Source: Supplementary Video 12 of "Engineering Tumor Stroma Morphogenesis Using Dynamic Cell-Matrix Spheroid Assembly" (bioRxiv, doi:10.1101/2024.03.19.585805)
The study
The authors culture colorectal cancer cell lines (mouse MC38 and CT26, human HT-29) in ultra-low attachment wells, alone or with a small amount of extracellular matrix (ECM) material mixed in: decellularized pig small intestine submucosa, type I collagen or Matrigel. They compare how the cultures develop and what the cells express.

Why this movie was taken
It is one of a set of live time-lapse films comparing cell lines and ECM additions. The file name gives HT-29 with Matrigel, day 0 to 3. A single-cell suspension (2,500 cells per well is the stated seeding number) was mixed with dilute Matrigel and put in a round-bottom 96-well plate at 37°C and 5% CO2. One well is shown in transmitted light, without fluorescent markers, through a 10x objective. Imaging began within 5 minutes of plating. The stated interval is 15 min, but 192 frames would then cover about 48 h, so the exact time span is unsure. Imaging was paused for feeding. No clock or scale bar is visible in the supplied frames.

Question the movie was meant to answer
How does the arrangement of HT-29 cells in the well change over time when Matrigel is present, and on what time scale?

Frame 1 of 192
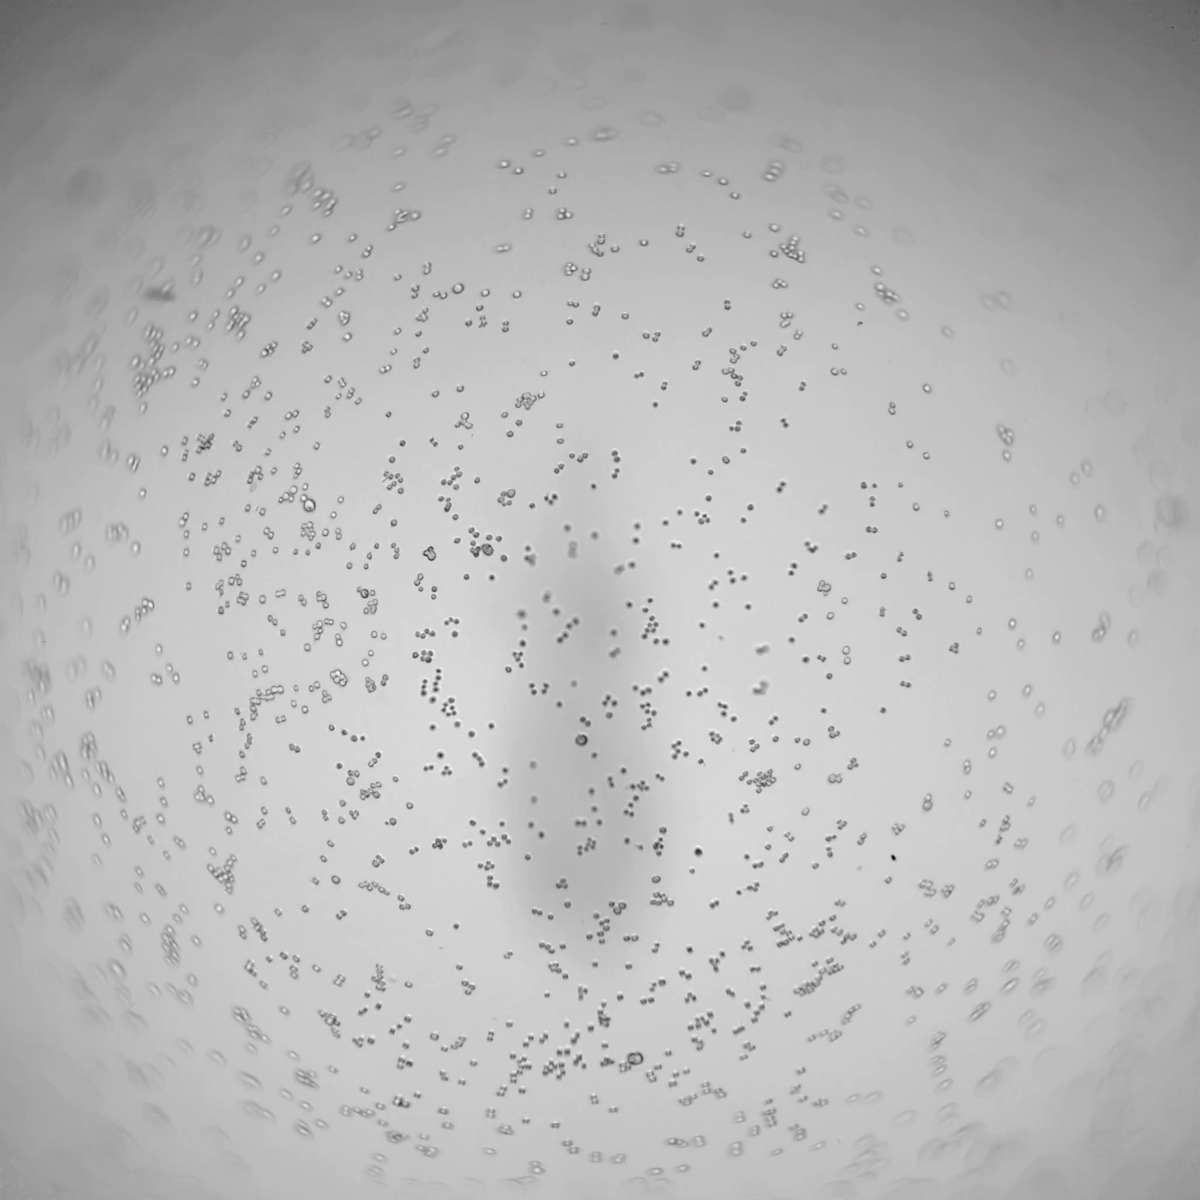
HT-29 cells are human colorectal carcinoma cells that keep much of their epithelial character, including E-cadherin, the adhesion protein that bonds neighbouring cells and links through catenins to contractile actin. The ultra-low attachment plastic denies them a surface to grip, so they can hold only each other or the dilute Matrigel, a basement-membrane extract rich in laminin and collagen IV that cells bind through integrins. In other spheroid cultures, cells first meet by settling and loose contact, then cadherin bonds strengthen and actomyosin pulls the aggregate compact. The film asks whether, and how fast, HT-29 cells gather this way when matrix is present.

Within minutes of plating, the cells are still a dispersed suspension: small, round and unspread, as expected of freshly detached cells, and scattered across the whole bowl with no central mass. Many sit in pairs or groups of a few up to a dozen or so, which may be incomplete dissociation, chance contact while settling, or very early adhesion; one frame cannot separate these. Cells toward the rim blur, probably because they lie higher on the curved wall, and a few blurred central ones may still be sinking. The Matrigel itself is not visible, and the diffuse central shadow lacks cellular structure, so I would not read it as an aggregate.

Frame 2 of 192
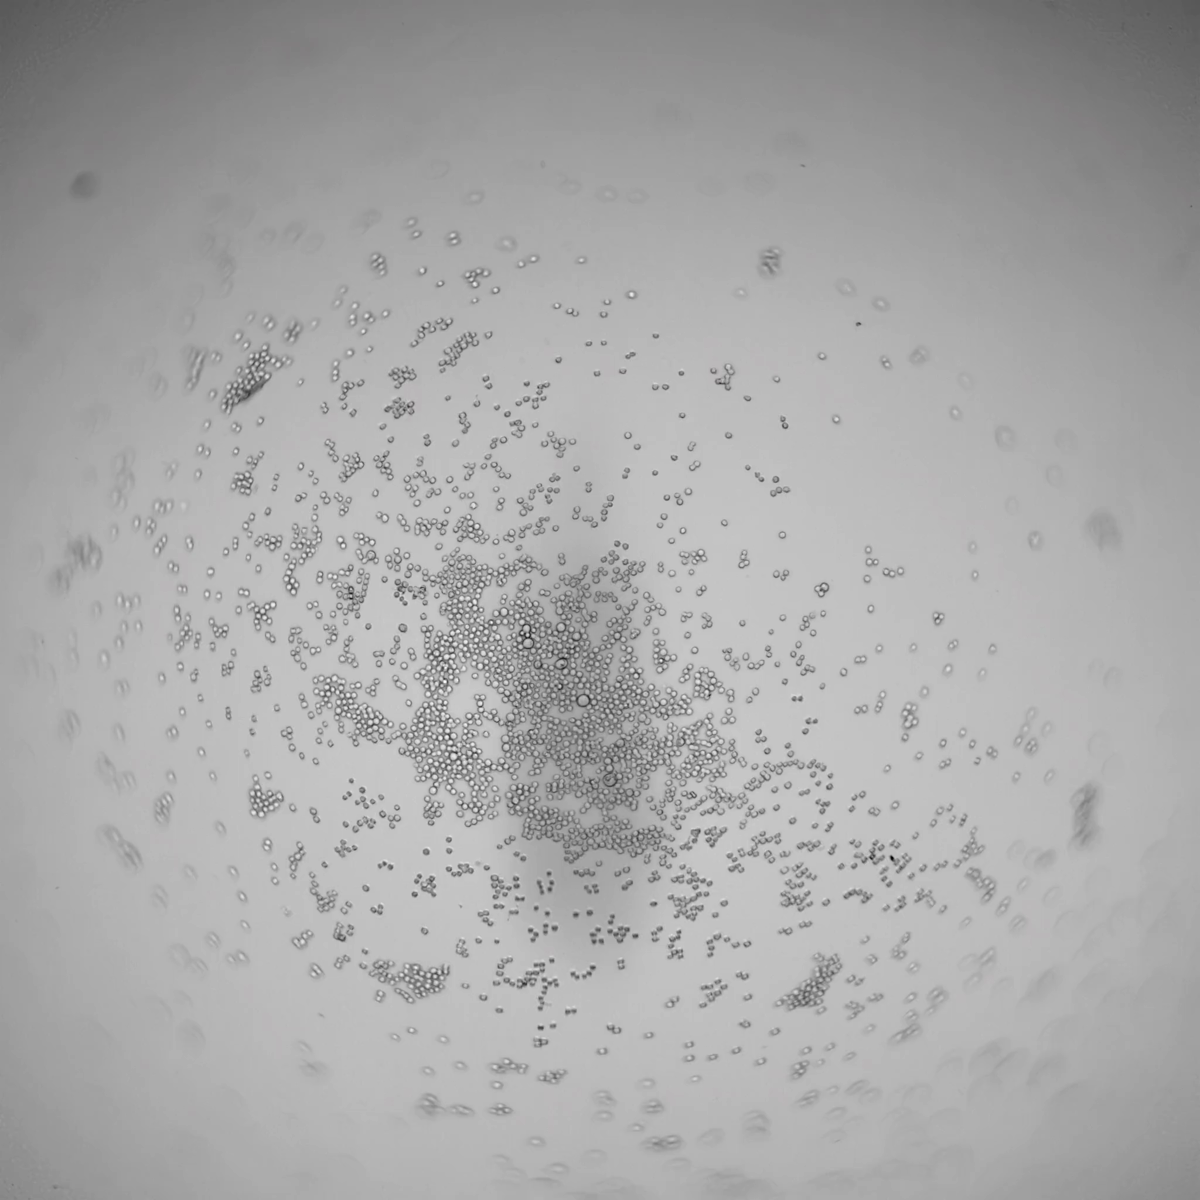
The HT-29 cells are gathering at the bottom of the bowl, most likely by sinking and then rolling or sliding down a wall they cannot grip. In one interval, nominally 15 minutes, the sparsely populated centre has filled with hundreds of cells while the outer slope has thinned. Division cannot supply that many so quickly, and crawling epithelial cells would probably cover only a few micrometres in that time. Many arrivals must come from the slope or from fluid above the focal plane, supporting the earlier idea that blurred cells were still sinking.

The gathering is not yet a spheroid. The cells form a loose, mostly single-layered raft with gaps, and each stays round with a distinct outline, so there is no sign of cadherin-driven compaction. Patches of tens of cells on the slope probably grew by collision, though some adhesion may already hold them. The dilute Matrigel evidently does not trap most cells in place.

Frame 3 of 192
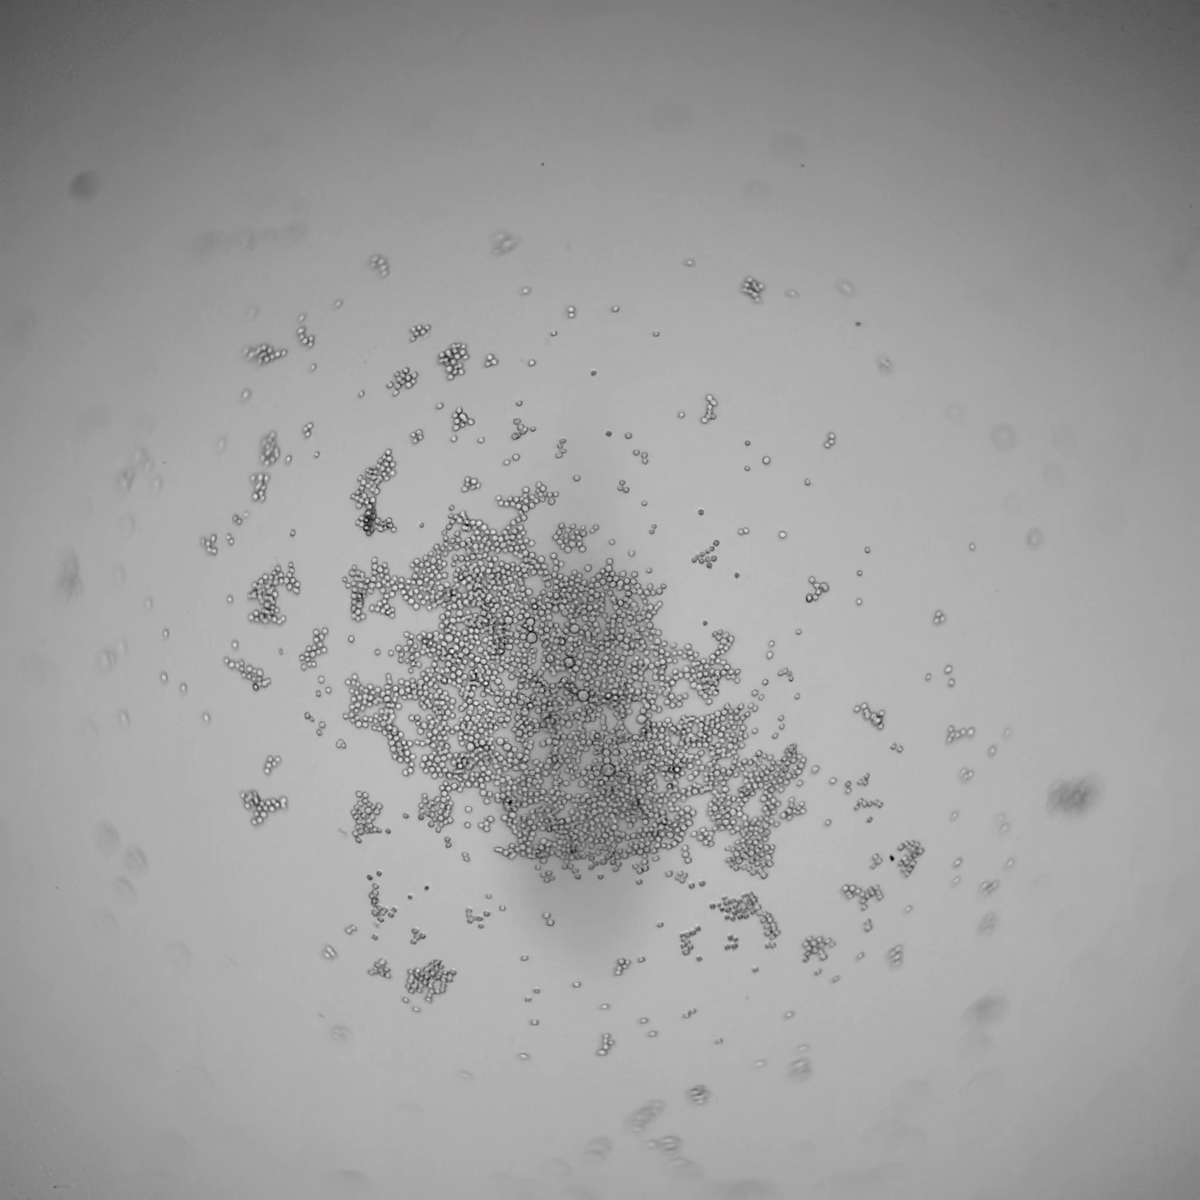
The HT-29 cells keep draining into the bottom of the bowl, and they now arrive largely as groups. The slope has lost most of its single cells, and those left there sit mainly in clusters of several to tens, while the central raft has grown wider and more continuous. Cells sliding down a converging wall would collide and merge like this without active crawling.

The shapes of these groups suggest that contacts have begun to hold. Many are chains or branched patches, and similar arms project from the raft around open gaps. In the study's matrix-free HT-29 film, cells at this frame pack instead into a nearly round, closely filled disc, as if still free to roll past one another. Matrigel is therefore the likely source of the early grip, perhaps by bridging integrins on neighbouring cells, although one well of each kind cannot exclude a difference in the suspensions; early cadherin bonds may add to it.

Any adhesion is not yet reshaping the cells. They remain round and individually outlined, with only local darker overlaps hinting at stacking, so this is still gathering rather than compaction.

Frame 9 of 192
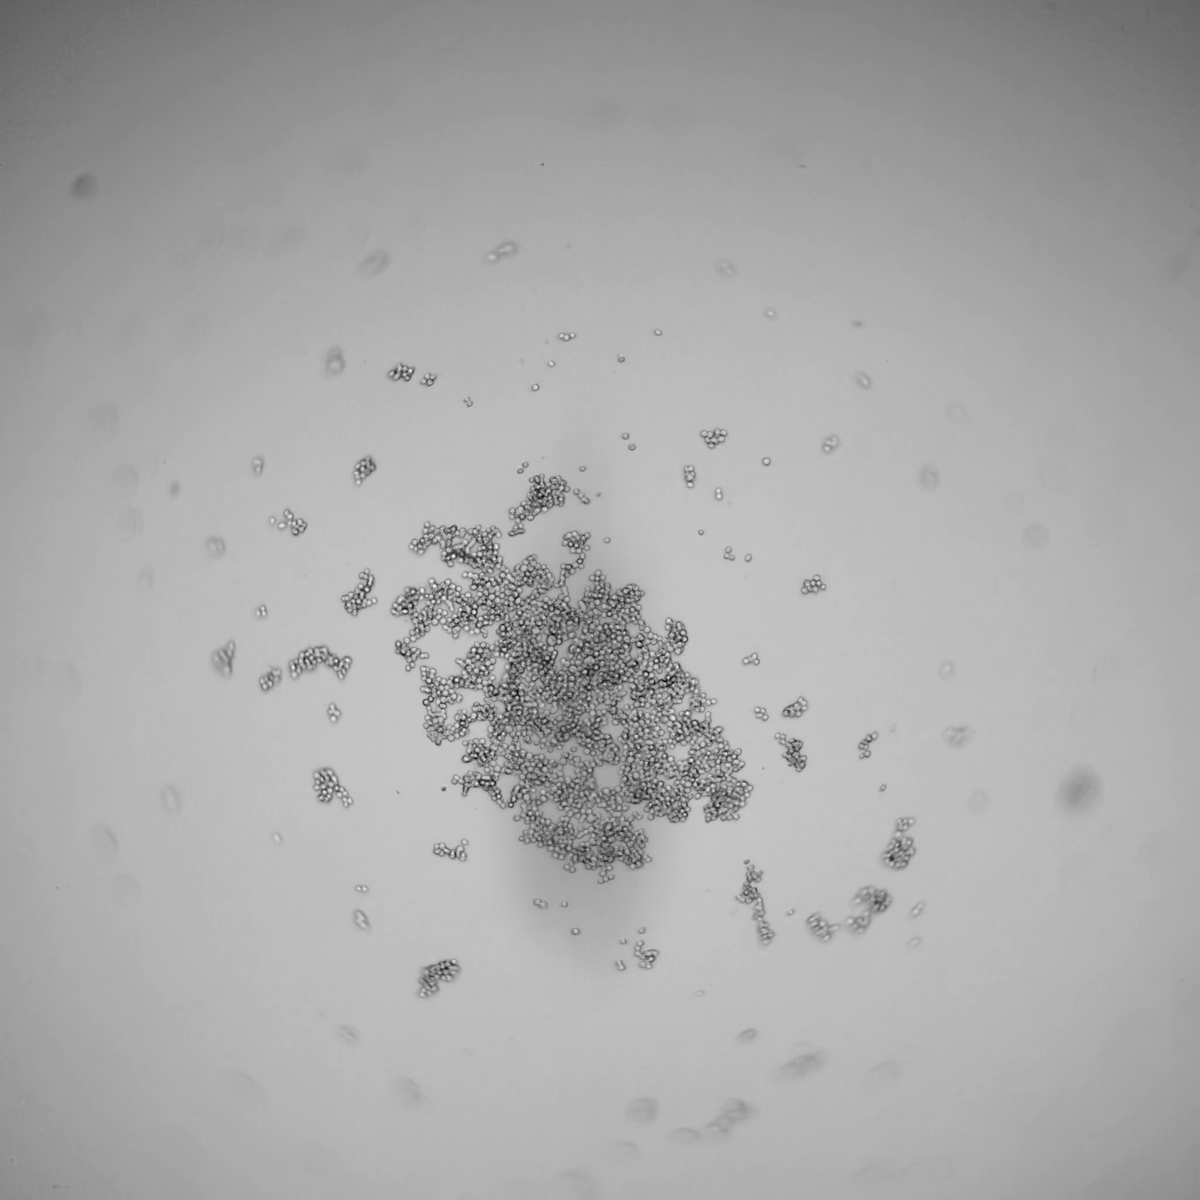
The HT-29 cells have moved from gathering to pulling on one another. Over nominally 90 minutes the raft narrows by roughly a fifth while its interior breaks into dense cords and clumps around clear gaps, some in areas that were continuous before. Sinking alone would tend to fill such gaps, so the cells are probably strengthening their contacts and drawing neighbours together locally, with E-cadherin and cortical actomyosin the likely agents. The matrix-free HT-29 raft is still an almost unbroken disc at this frame, so Matrigel-integrin bridges probably help here. Darker overlaps suggest cells are also stacking.

The contacts hold unevenly: side arms fold into the raft, but a chain linked to its edge separates early, and a bridge to a neighbouring clump forms and then parts.

Loose cells clear mostly at the start, whereas several slope clusters later round up but barely advance. The matrix-free slope empties almost completely within about the first five frames, so wall friction or a shallow slope alone is a weak explanation; Matrigel probably sticks these clusters to the wall or slows them. Cells remain round and distinct, so this is early, patchy contraction without a smooth spheroid.

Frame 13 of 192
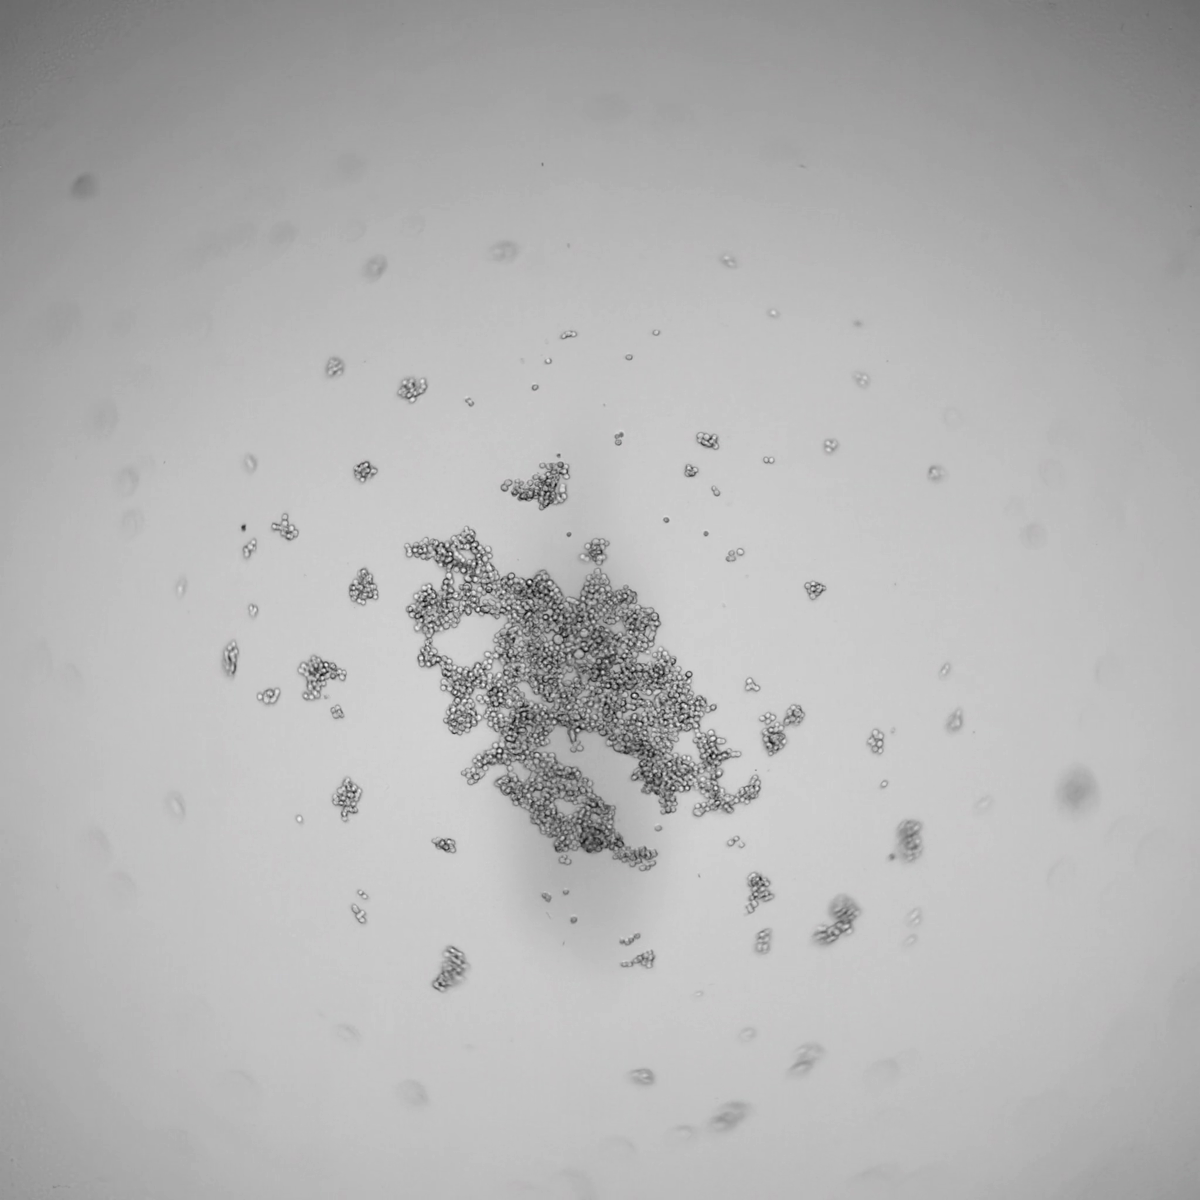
The HT-29 raft is pulling itself into several local condensations faster than its contacts can hold it together as one sheet. Over nominally an hour its outer span barely shrinks, but cells cover less of that area. Near a small hole in the lower raft, a cleft opens within the first interval and keeps widening, leaving a lower lobe joined mainly on one side. That lobe narrows and its tip darkens, probably as cells stack. Another cleft, higher up, opens briefly and then closes, so contacts can also re-form.

On one flank, gaps enlarge and join into a rounded hole spanned by a chain only one or two cells wide. Such a strand holding suggests real adhesion under tension, although sliding of the raft could also help open the gaps.

Slope clusters show the same behaviour on a small scale: several become more compact nearly in place, one chain splits in two, and neighbouring clumps fuse. This points to contraction within each group rather than settling alone. Cells remain individually outlined.

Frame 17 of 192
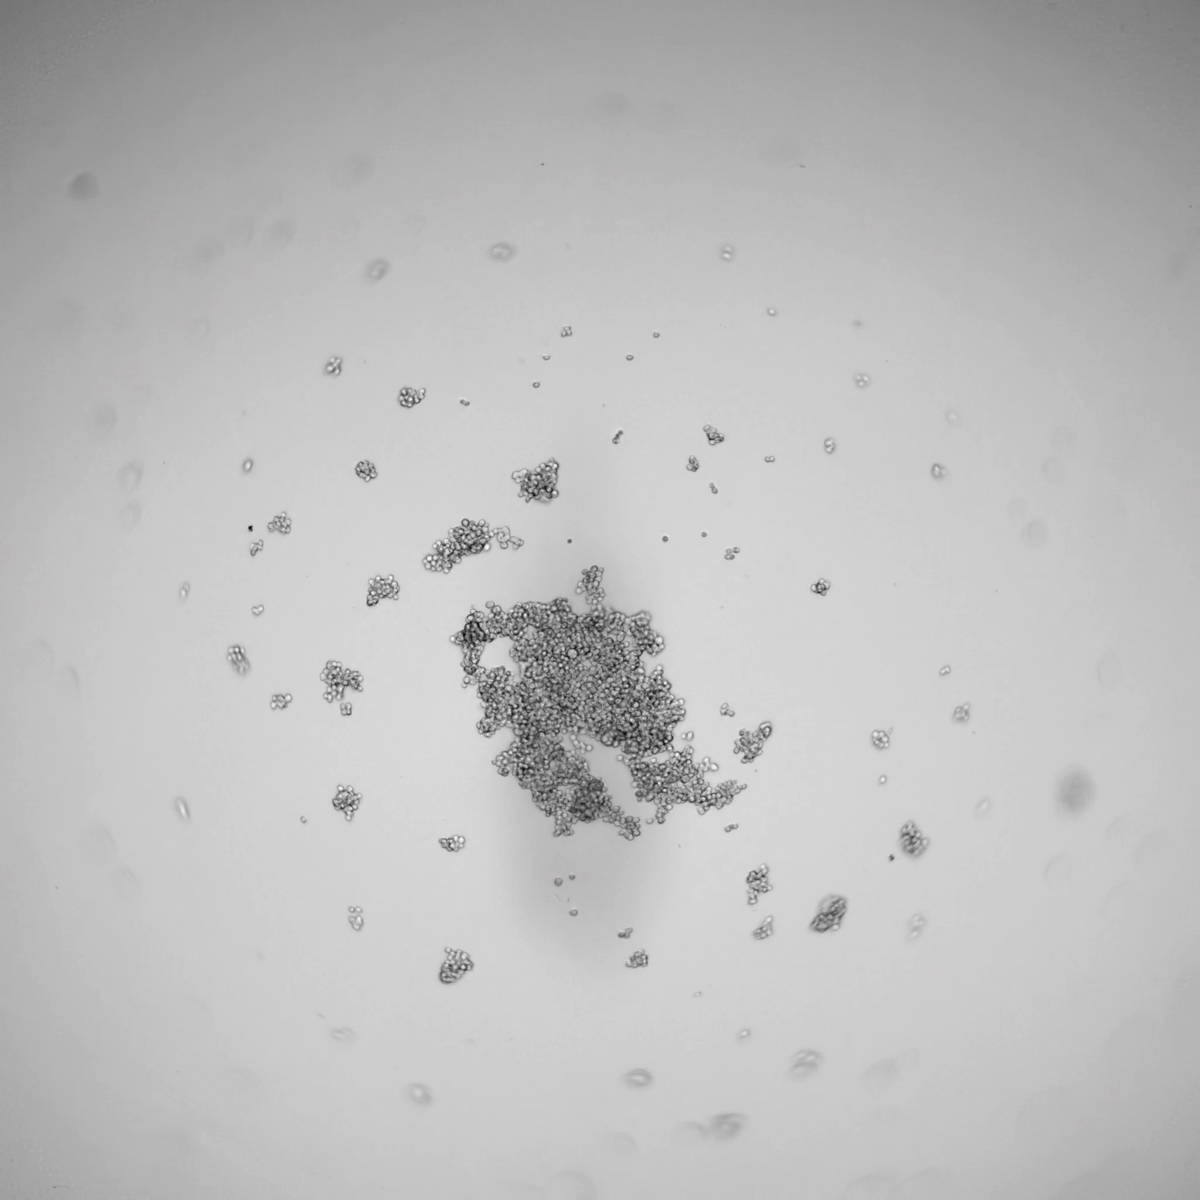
The HT-29 raft is now shrinking as a connected body while shedding parts whose attachments fail. Over nominally an hour its main body narrows by roughly a fifth, interior gaps close and the flank hole becomes much smaller. The strand around that hole holds as its corner thickens and darkens, so the cells are probably shortening the ring through cadherin-linked actomyosin tension and stacking there. The lower lobe's remaining gaps also fill and its join to the core broadens, partly reversing the separation noted earlier.

Contacts fail elsewhere. The upper arm thins at its base and breaks away about midway; its cells then close their own internal gap and draw into a denser clump, which argues for contraction within the group, since contact with the raft is gone. A new cleft nearly isolates the opposite lower limb.

On the slope, neighbouring clumps merge and round up. Cell outlines persist, so the tissue is consolidating but is not yet a smooth spheroid.

